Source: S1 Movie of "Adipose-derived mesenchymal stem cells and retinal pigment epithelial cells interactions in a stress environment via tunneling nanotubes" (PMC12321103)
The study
The authors culture RPE-1 cells alone, mixed 1:1 with AdMSCs, or separated from them by a porous membrane, stress them by serum starvation or low oxygen, and measure viability, reactive oxygen species, thin intercellular bridges and the distribution of mitochondria.

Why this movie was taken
It is the live-imaging part of the work, showing AdMSCs and RPE-1 cells in direct co-culture; the text cites it for serum starvation. Grey is transmitted light (DIC). Mitochondria are stained with JC-1: red marks aggregates in mitochondria with a high membrane potential, green marks the monomer seen when they are depolarised; overlap looks yellow. The frames do not label which cell is which type, and it is not stated whether one or both types were stained. Single panel, confocal microscope, 6 frames. The methods give one image every 4 min for 30 min, but no clock is printed. Scale bar 189.9 µm.

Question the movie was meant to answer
Where are the JC-1-labelled mitochondria in and between the co-cultured cells, and does their position or colour change over time?

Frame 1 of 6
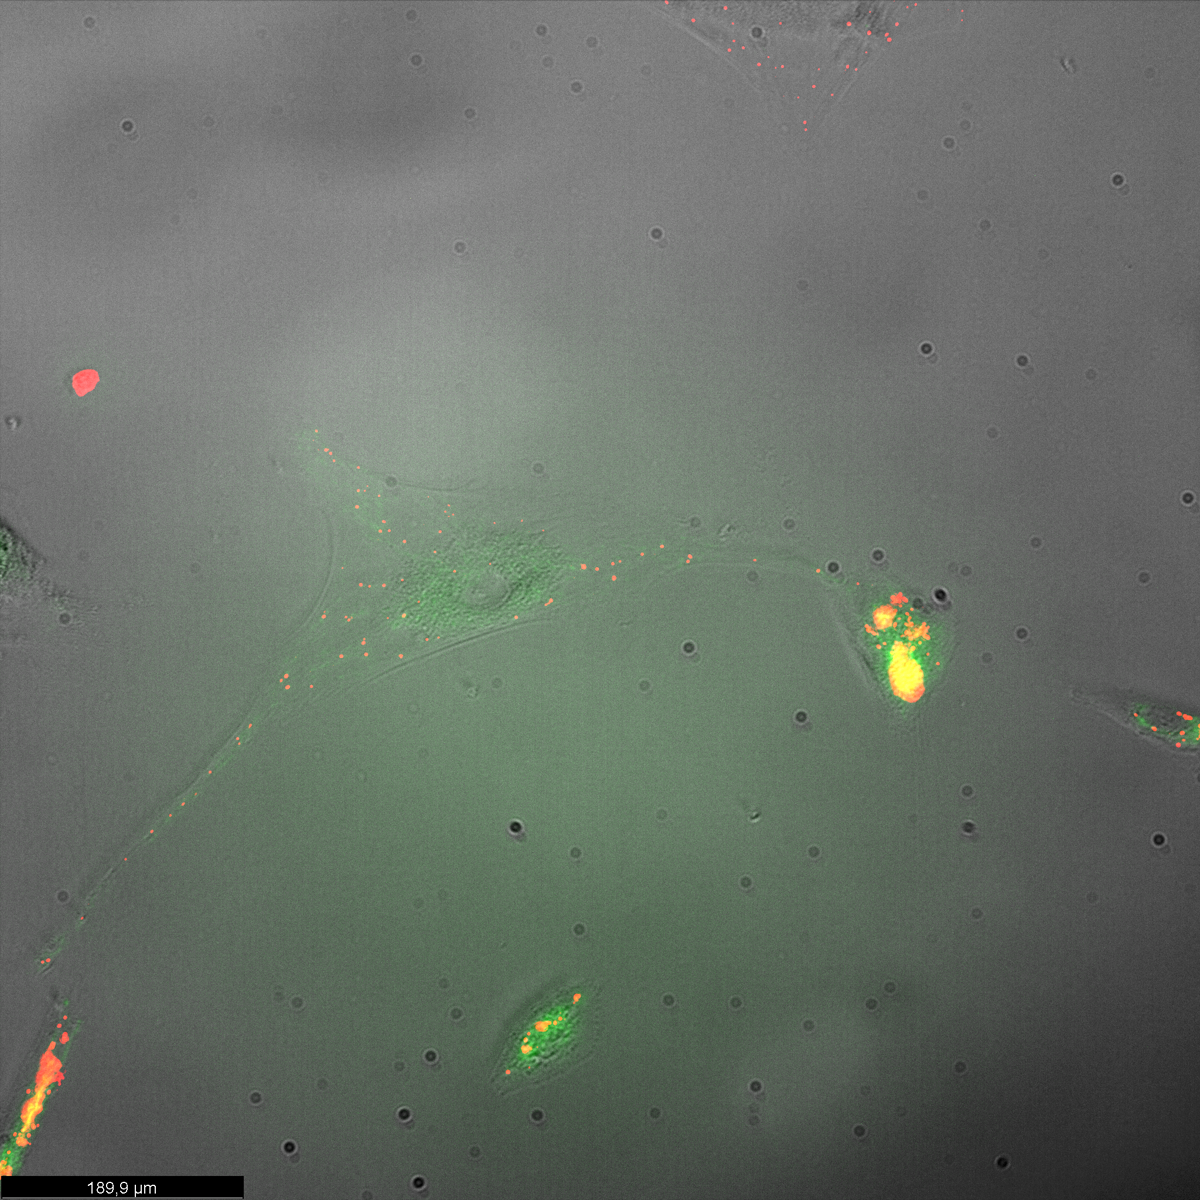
This is a sparse, stressed co-culture in which AdMSCs and RPE-1 cells can touch and may share material. In another co-culture, MSCs passed mitochondria to the RPE line ARPE-19, and actin-based tunnelling nanotubes carried them between MSCs and other ocular cells (PMC7330858). The movie asks whether something similar happens here as serum starvation strains respiration. JC-1 enters mitochondria according to membrane potential, forming aggregates where it is high and staying monomeric where it is low.

One large, spread cell, probably an AdMSC by its shape, extends two processes roughly 200–300 µm long. One reaches a compact cell, possibly RPE-1, and the other ends close to an elongated neighbour. The first is roughly 10 µm wide over much of its length, so it is a tapering cell arm rather than a nanotube, which in ARPE-19 measures 50–300 nm (PMC3310865). Small aggregate-positive puncta, probably single mitochondria or short fragments, are strung along both processes and out to the compact cell's rim, so polarised mitochondria lie far from the large cell's nucleus. Around that nucleus the monomer dominates, suggesting lower potential or weak dye loading.

The compact and elongated neighbours instead hold dense aggregate clusters overlapping monomer, so potential and dye load differ strongly between cells. Such large clumps could be crowded mitochondria or dye accumulation in a stressed cell. A single frame shows neither direction of travel nor donor, and whether the process is open to the compact cell or merely touches it is unresolved.

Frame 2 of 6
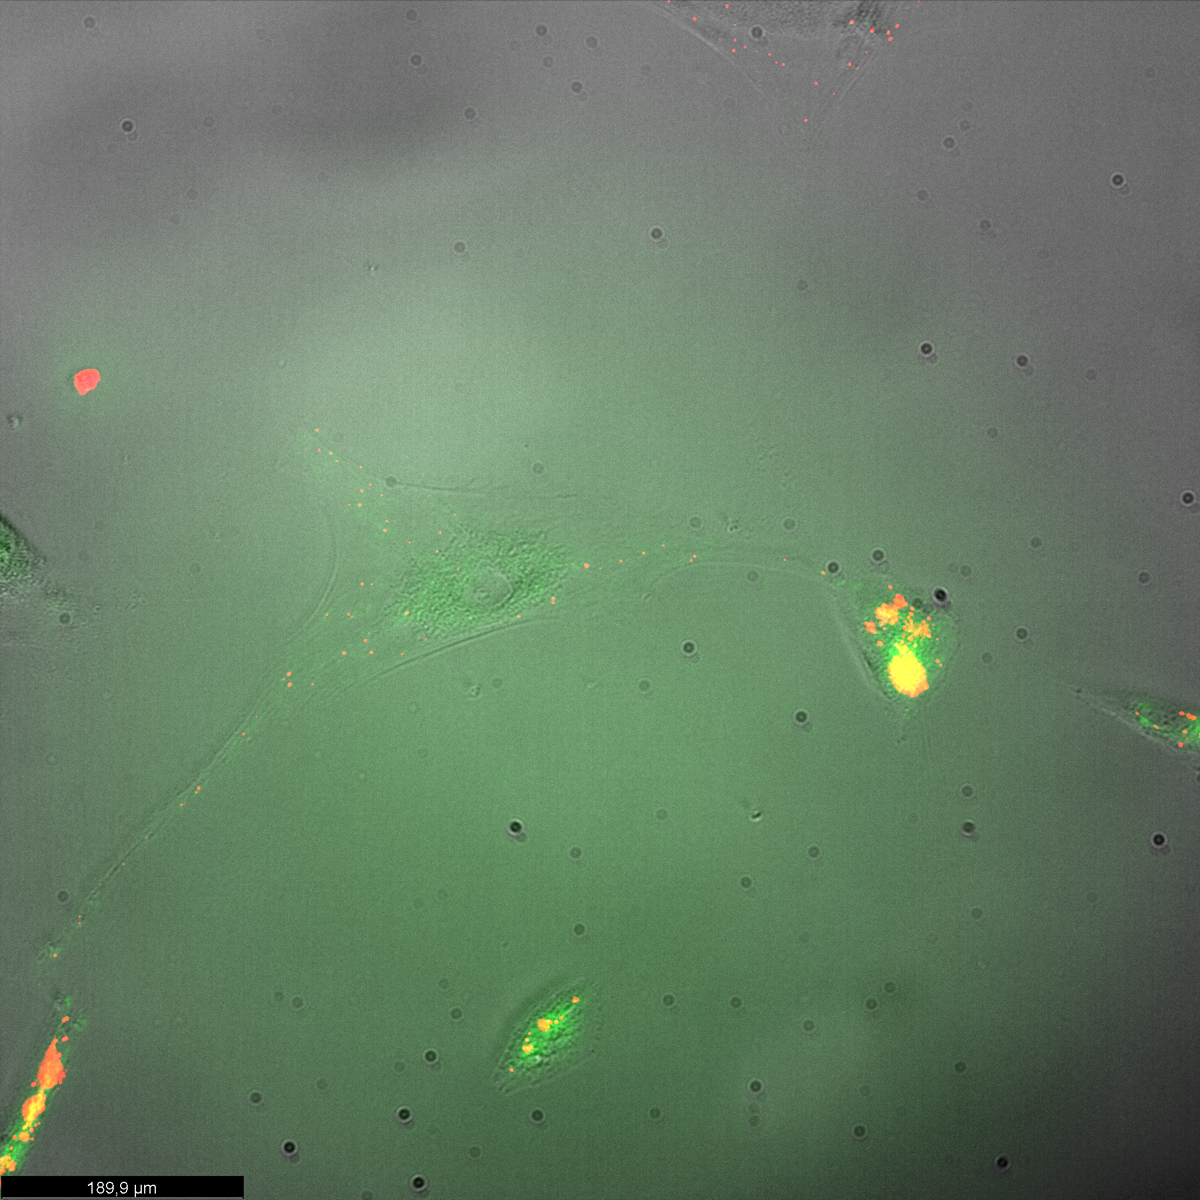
Mitochondria in the large cell's process toward the compact cell may be moving, although no crossing between cells is resolved. One isolated aggregate-positive punctum now lies about 24 µm nearer the compact cell, while the puncta on either side of it shift only about 4 µm. If it is the same organelle, and the interval is 4 min, it averaged about 0.1 µm/s, slow enough for motor transport along microtubules with pauses. With only two time points, one punctum fading as another appears would look the same.

At the compact cell's rim, a small punctum just beyond the join is gone and a larger one lies about 26 µm deeper, beside the upper clusters. A mitochondrion moving inward would leave this pattern, but so would a fragment coming loose from the cluster, so entry is not shown.

The large cell has roughly a fifth fewer aggregate-positive puncta around its nucleus, and those along its other long process occupy less area. The large cell at the field edge loses some too. Those mitochondria may have lost potential, moved or left focus, or their dye may have bleached. Monomer signal rises even over cell-free areas, so it cannot be read as depolarisation.

The compact cell keeps its main aggregate mass while its smaller clusters rearrange slightly, so its polarised pool, or trapped dye, largely persists.

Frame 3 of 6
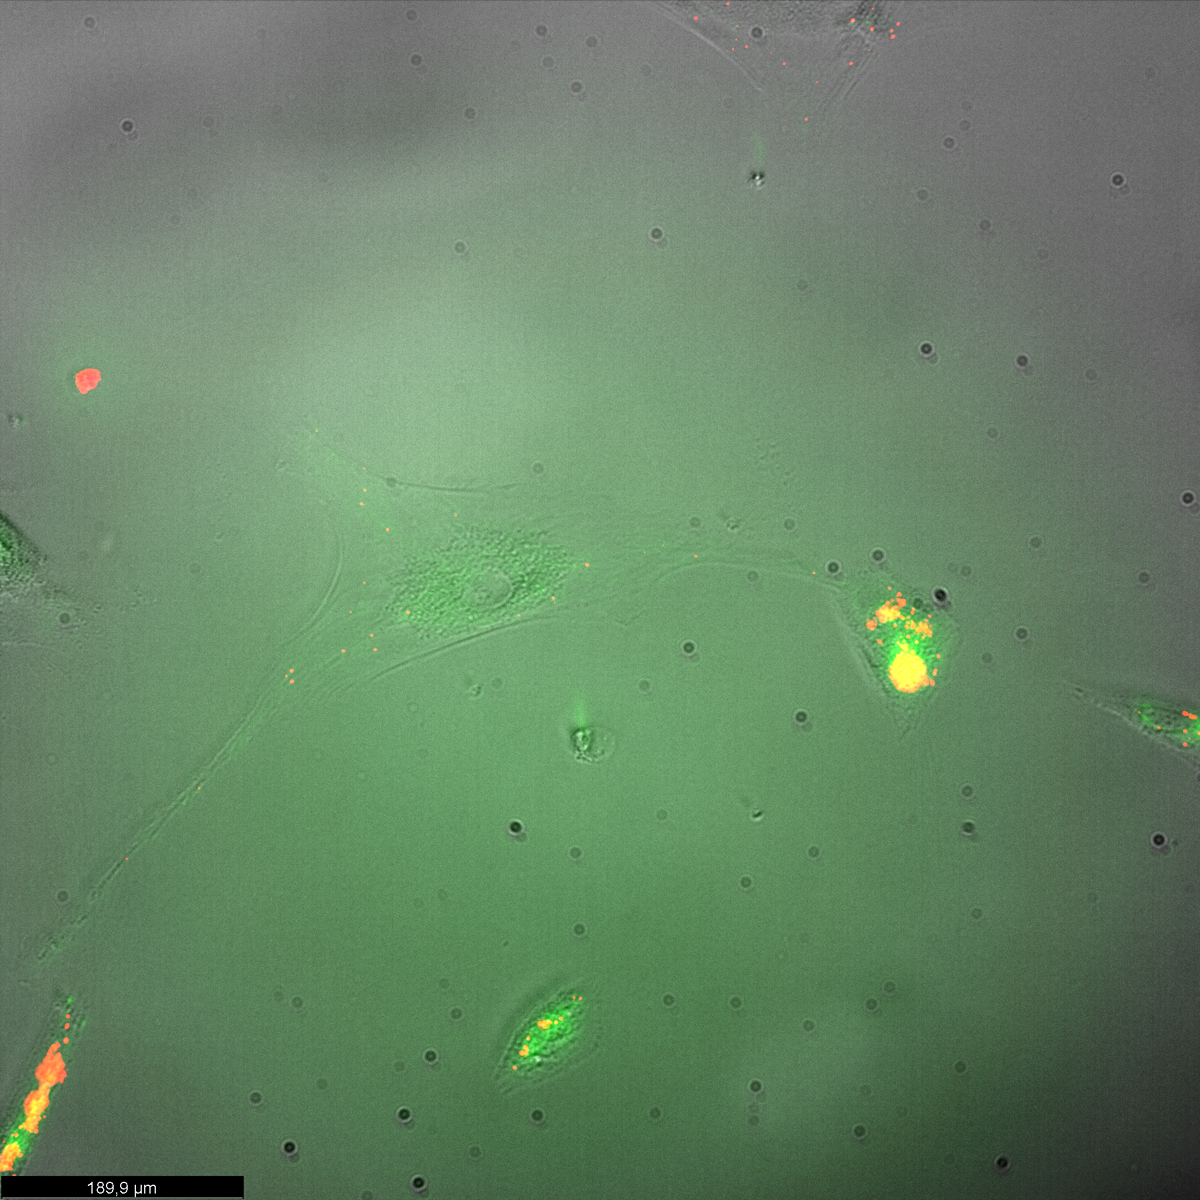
The large cell keeps losing visible polarised mitochondria while its processes stay intact. Toward the compact cell, the run of aggregate-positive puncta nearest the cell body has nearly emptied. The process to the elongated neighbour keeps only a few, and the large cell at the field edge thins out too. Loss in separate cells argues against export to a neighbour as the main cause. Starvation-driven depolarisation is possible, but bleaching of small, weakly loaded mitochondria or a slight focus shift would look similar, and monomer shows no clear matching rise in the processes.

Near the compact cell, two puncta have become one. The trailing mitochondrion may have advanced another 20–25 µm, matching its earlier pace, or the leading one may have backed up about 7 µm while the other faded. Neither shows entry.

The compact cell keeps its bright mass, and its upper clusters resolve into rounder puncta, perhaps swollen or fragmented mitochondria. Nothing shows these arrived from its neighbour.

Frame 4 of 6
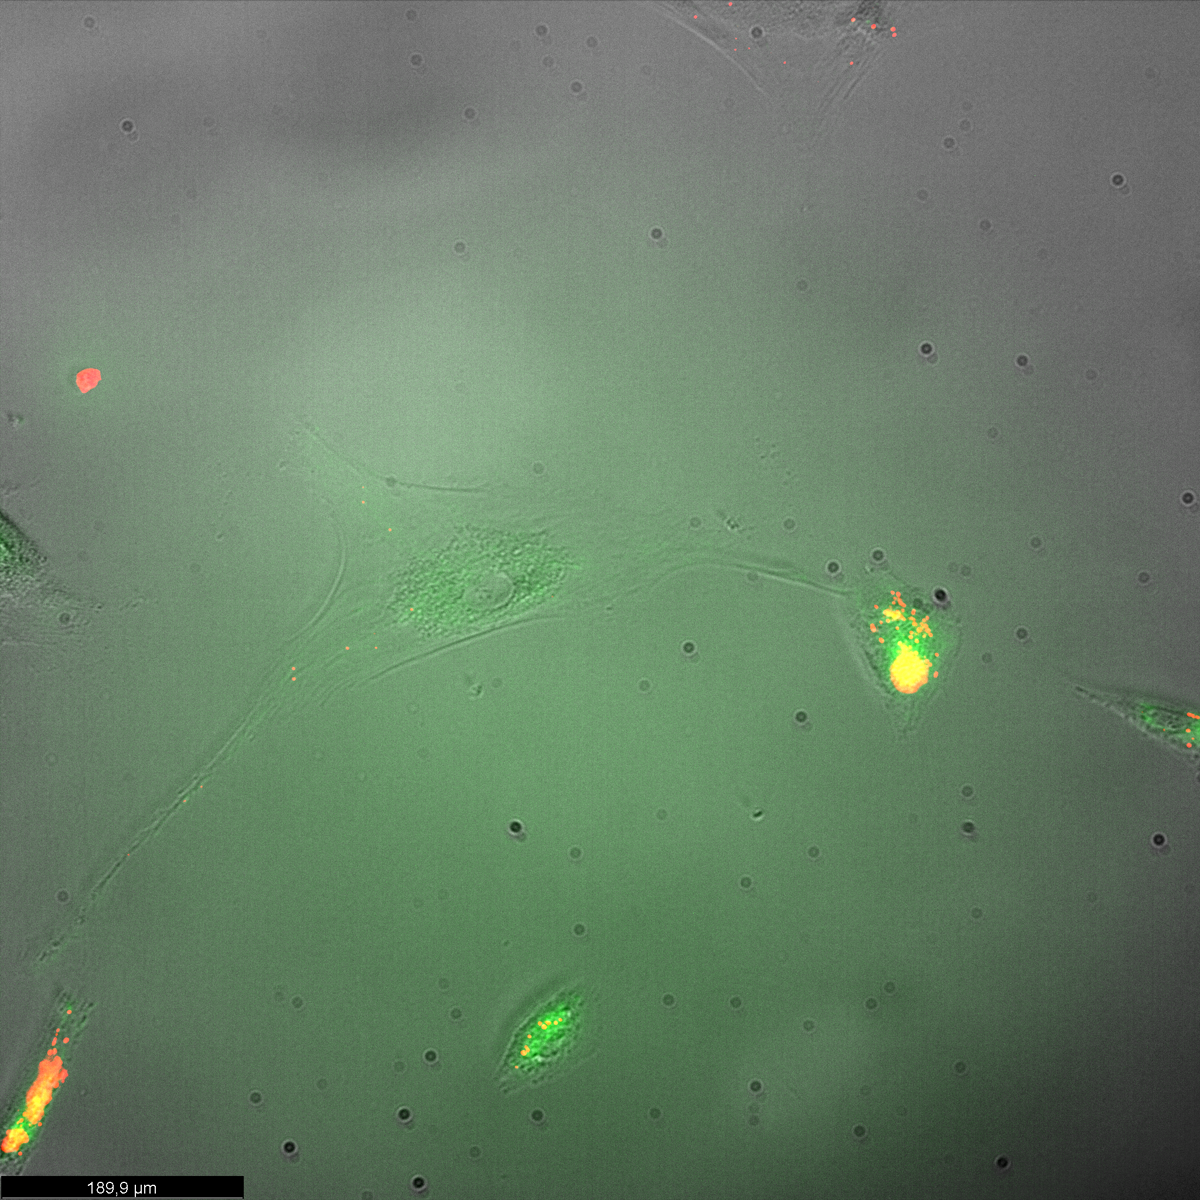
The large cell now shows no clear aggregate-positive mitochondria in its process toward the compact cell, although that process remains attached and its edges stand out more sharply. Other cells, including the isolated one, have also become crisper, so a slow focus shift is likely, though the process sharpens most and may also be tightening or lifting. The punctum nearest the contact was roughly 25 µm short of the compact cell, so entry at the earlier pace is conceivable. However, puncta much farther back vanished too and no arrival is visible at the junction, making transfer a weak explanation; the motion proposed earlier can no longer be tracked.

A few puncta persist near the base of the other process. Farther along it, three smaller aggregate-positive puncta remain within about 4 µm of their previous positions, so these mitochondria are nearly stationary and have not visibly switched to monomer.

The compact cell's upper clusters separate further into small puncta and lose about a fifth of their aggregate area while its dense mass persists. Its mitochondria may be dispersing or fragmenting, or the clusters may be eroding by the same signal loss seen elsewhere; neither needs incoming organelles. The small isolated cell also keeps fewer, smaller aggregates, so signal loss does not depend on visible contact.

In the elongated neighbour, a second aggregate cluster at the end away from the process shifts roughly 10 µm toward the main mass, so its mitochondria are redistributing inside the cell.

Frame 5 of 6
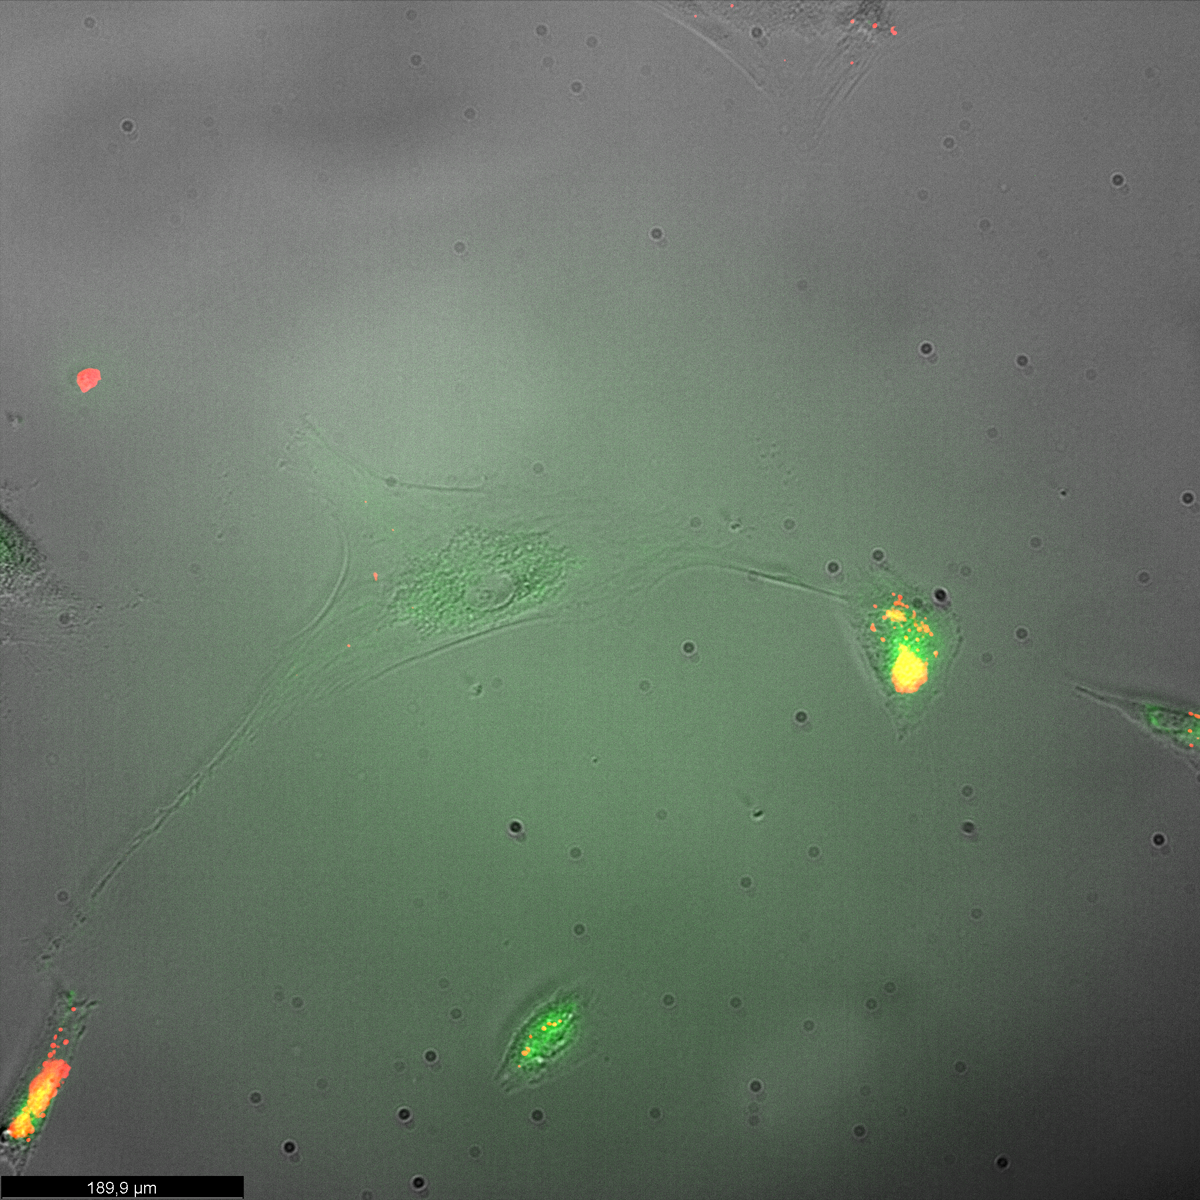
The large cell keeps very few visible polarised mitochondria, yet its processes stay intact, so losing this signal has not made them retract. Near the base of the process toward the elongated neighbour, a pair of aggregate-positive puncta all but disappears while one closer to the cell body stays. The small puncta farther out along that process have also gone.

One larger, slightly elongated aggregate-positive body, about 6 µm long, appears beside the nucleus-bearing region. No punctum lay within about 40 µm of it in the previous frame, but a few sat only about 10 µm away earlier in the movie and then vanished. It could be one of those mitochondria, or a cluster, returning to focus, one carried inward, or a drifting stained fragment. Its appearance shows that new signal need not mean transfer.

The compact cell's upper clusters shrink by roughly another 15% and regroup slightly, and its dense mass persists.

The elongated cell reorganises along its length: its rear aggregate cluster moves about 10 µm closer and now abuts the main mass, the cell narrows at that rear end, and its near end changes outline, probably by membrane protrusion. This looks like mitochondria drawn forward as the cell shifts toward the process, but no clear mitochondrial bridge joins them.

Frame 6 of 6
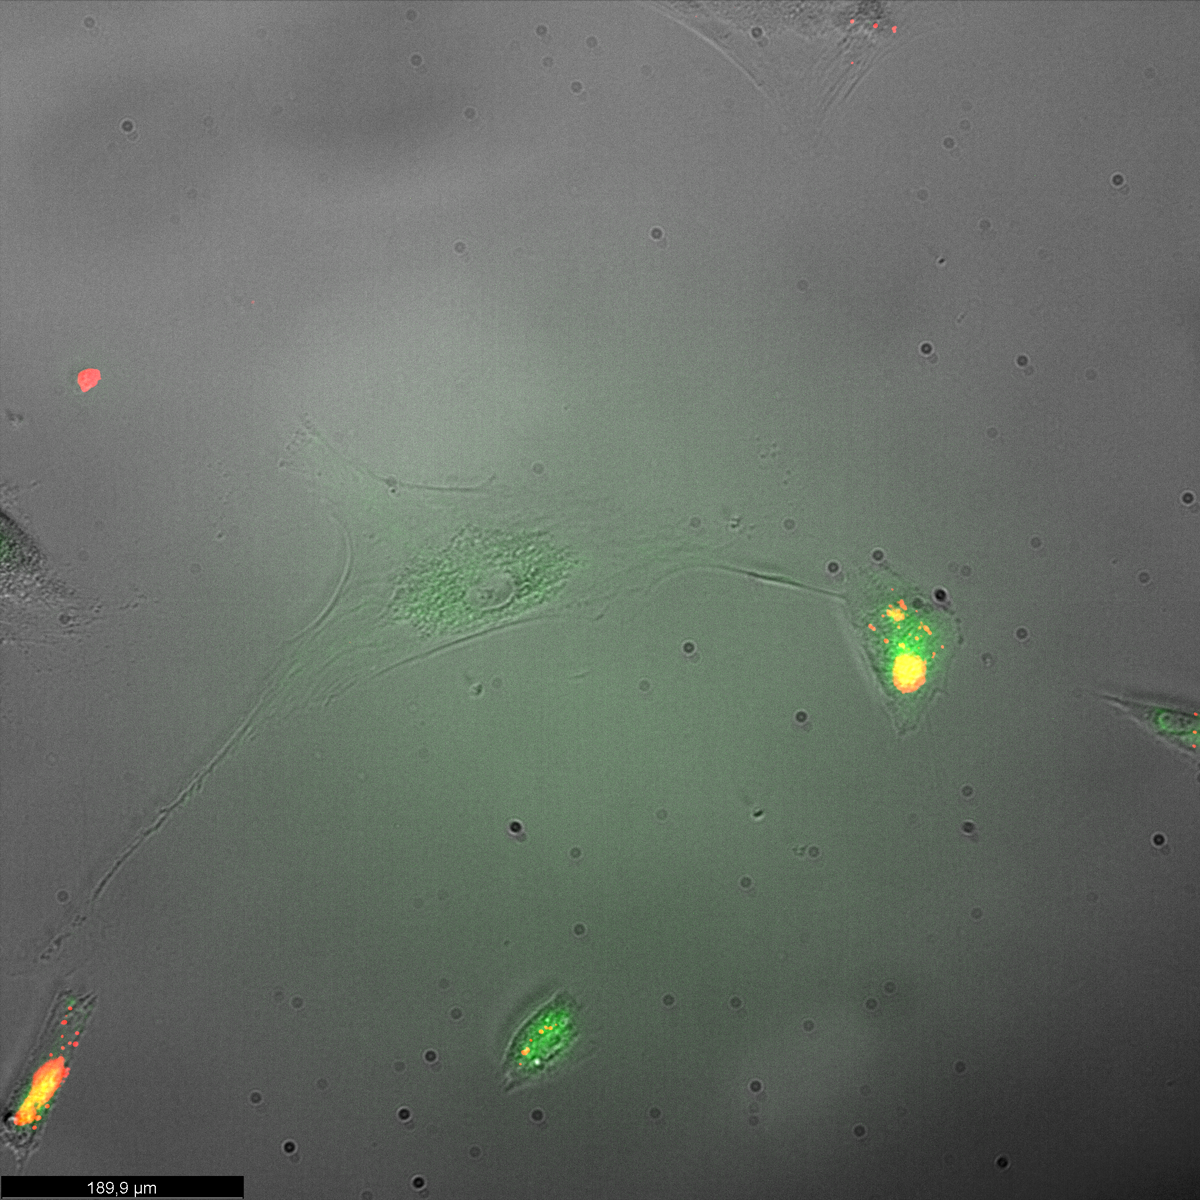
The large cell has now lost its last clear aggregate-positive mitochondria: the elongated body beside its nucleus, the punctum near the base of the process toward the elongated neighbour and the few small puncta elsewhere have gone or fallen to a trace. The body's one-frame appearance fits a mitochondrion passing through focus, though rapid depolarisation, bleaching or a drifting fragment remains possible. Monomer around the nucleus has not risen in exchange, so depolarisation is not demonstrated. The process to the compact cell still holds, so a physical link outlasts the visible polarised pool.

The compact cell keeps its dense mass, while its upper clusters lose about a third of their area in this interval, the opposite of what obvious delivery would produce. In the elongated neighbour, the rear cluster has merged with the main mass into one compact body, while small puncta near the end facing the process rearrange. None bridges the gap, so this is probably internal redistribution.

The cell at the field edge beyond the compact cell pulls its thin tail back by roughly 15–20 µm. Its nucleus has been creeping the same way since the start, about 10 µm or more in all, while the tail tip stayed put, so this is probably delayed rear release during migration. Starvation has therefore not stopped motility. Across the movie, mitochondrial position and signal change, but transfer is not demonstrated.

